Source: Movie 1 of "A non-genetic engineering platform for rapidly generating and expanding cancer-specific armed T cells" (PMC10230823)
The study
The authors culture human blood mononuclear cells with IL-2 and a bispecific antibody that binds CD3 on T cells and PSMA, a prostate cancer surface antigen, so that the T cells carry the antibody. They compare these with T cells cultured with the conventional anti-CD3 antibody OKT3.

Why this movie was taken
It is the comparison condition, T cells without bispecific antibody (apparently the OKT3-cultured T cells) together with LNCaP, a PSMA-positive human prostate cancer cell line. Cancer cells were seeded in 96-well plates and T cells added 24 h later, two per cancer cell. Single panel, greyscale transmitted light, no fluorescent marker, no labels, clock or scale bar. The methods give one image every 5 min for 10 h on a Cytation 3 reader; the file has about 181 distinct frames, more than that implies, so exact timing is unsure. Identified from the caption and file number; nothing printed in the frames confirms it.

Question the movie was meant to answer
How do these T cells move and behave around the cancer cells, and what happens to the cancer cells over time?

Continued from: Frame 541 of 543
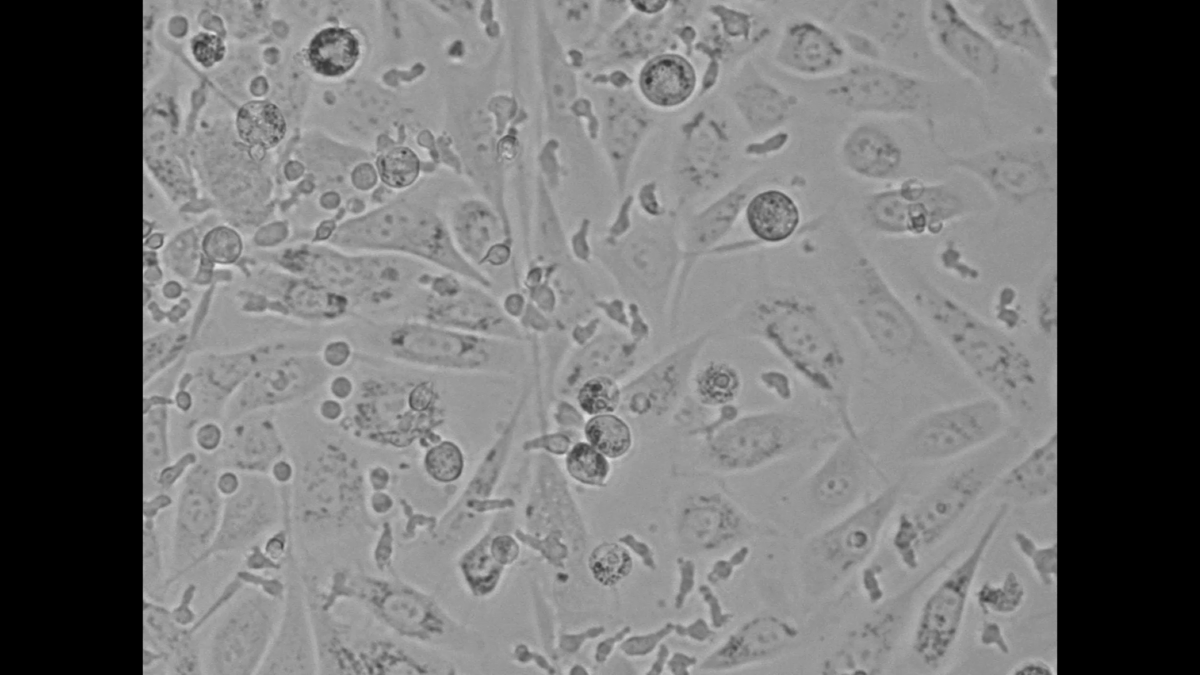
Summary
T cells crawl by pushing a front and pulling a uropod. Activated T cells kill only after recognising a target, and this condition lacks an antibody bridge to PSMA. If the 181 distinct images are 5 min apart, the movie spans about 15 h, but the stated 10 h makes these times uncertain; cells here held a mitotic sphere for five to nine images before cleaving, or 25–45 min at that spacing, which is plausible. T cells moved from the first interval. Round and elongated cells were about equally common at first, elongated ones rose to roughly two thirds, and T cells in the field about doubled by frame 175. Between frames 107 and 109 (~3 h) one giant tumour cell collapsed within one image. It blebbed, swelled clear blebs and lost anchorage, drifting out of view by frame 263 (~7 h) without visible rupture. Other dead cells drifted through. Attached LNCaP cells repeatedly retracted and respread. They also divided: an apparent first cleavage came near frame 127 (~3.5 h), and about twenty were seen by frame 541, most after frame 220. The final field is crowded with spread, often elongated tumour cells.

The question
The movie answers this partly. It shows T-cell behaviour clearly: the T cells search actively, make mostly brief contacts and form no lasting ring before a recorded death (frames 71–541). Most tumour cells they touched stayed spread, moved or divided (frames 239–299, 367, 541). The strongest candidate attack, T cells crowded on a small cell that turned dense and ragged (frames 244–256), ended with that cell smooth again. A rounded cell that blebbed and shrank (frames 215–221) later apparently respread. The giant cell died (frames 109–263), but its trigger is unproven; T cells lay at its edge, and an early lethal hit cannot be excluded. Spontaneous death is equally possible. Other dead bodies arrived already damaged. In the companion knob-hole bispecific movie, by contrast, small cells ring many tumour cells, which round up and clump. That fits a missing bridge here, but they are single fields without a death marker, cannot give a killing rate, and no tumour-only well is shown.

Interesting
1. The giant cell kept large, closed blebs for hours after collapse (frames 109–239). Its membrane may have resisted rupture, as in slow apoptosis with late swelling, or it may have been a polyploid cell failing in mitosis. In fibroblasts, swelling activates NINJ1, which promotes membrane rupture in secondary necrosis [PMC10657445], so the delay here is notable. I am confident of the sequence, not the mechanism. Annexin V, propidium iodide, a caspase-3 reporter and a DNA dye, with and without T cells, would test it.

2. One LNCaP cell kept a round body inside a clear vacuole from about frame 127 until it left view near frame 505, suggesting entosis or engulfment of a T cell or dead cell. It became a pale disc and, from about frame 406, slid across its neighbours, so it had lost its hold and may have been dying. Confidence in engulfment is low, because overlap or a fluid vacuole could look similar. Differently labelled T cells and tumour cells, a membrane dye and confocal sections would show what is inside.

3. The tumour population became more elongated while dividing (frames 1 and 541). This may be continued spreading after seeding, or a response to T-cell cytokines. I am fairly sure of the change but not the cause. Tumour-only wells, T-cell-conditioned medium and interferon-gamma or TNF blockade would separate these.

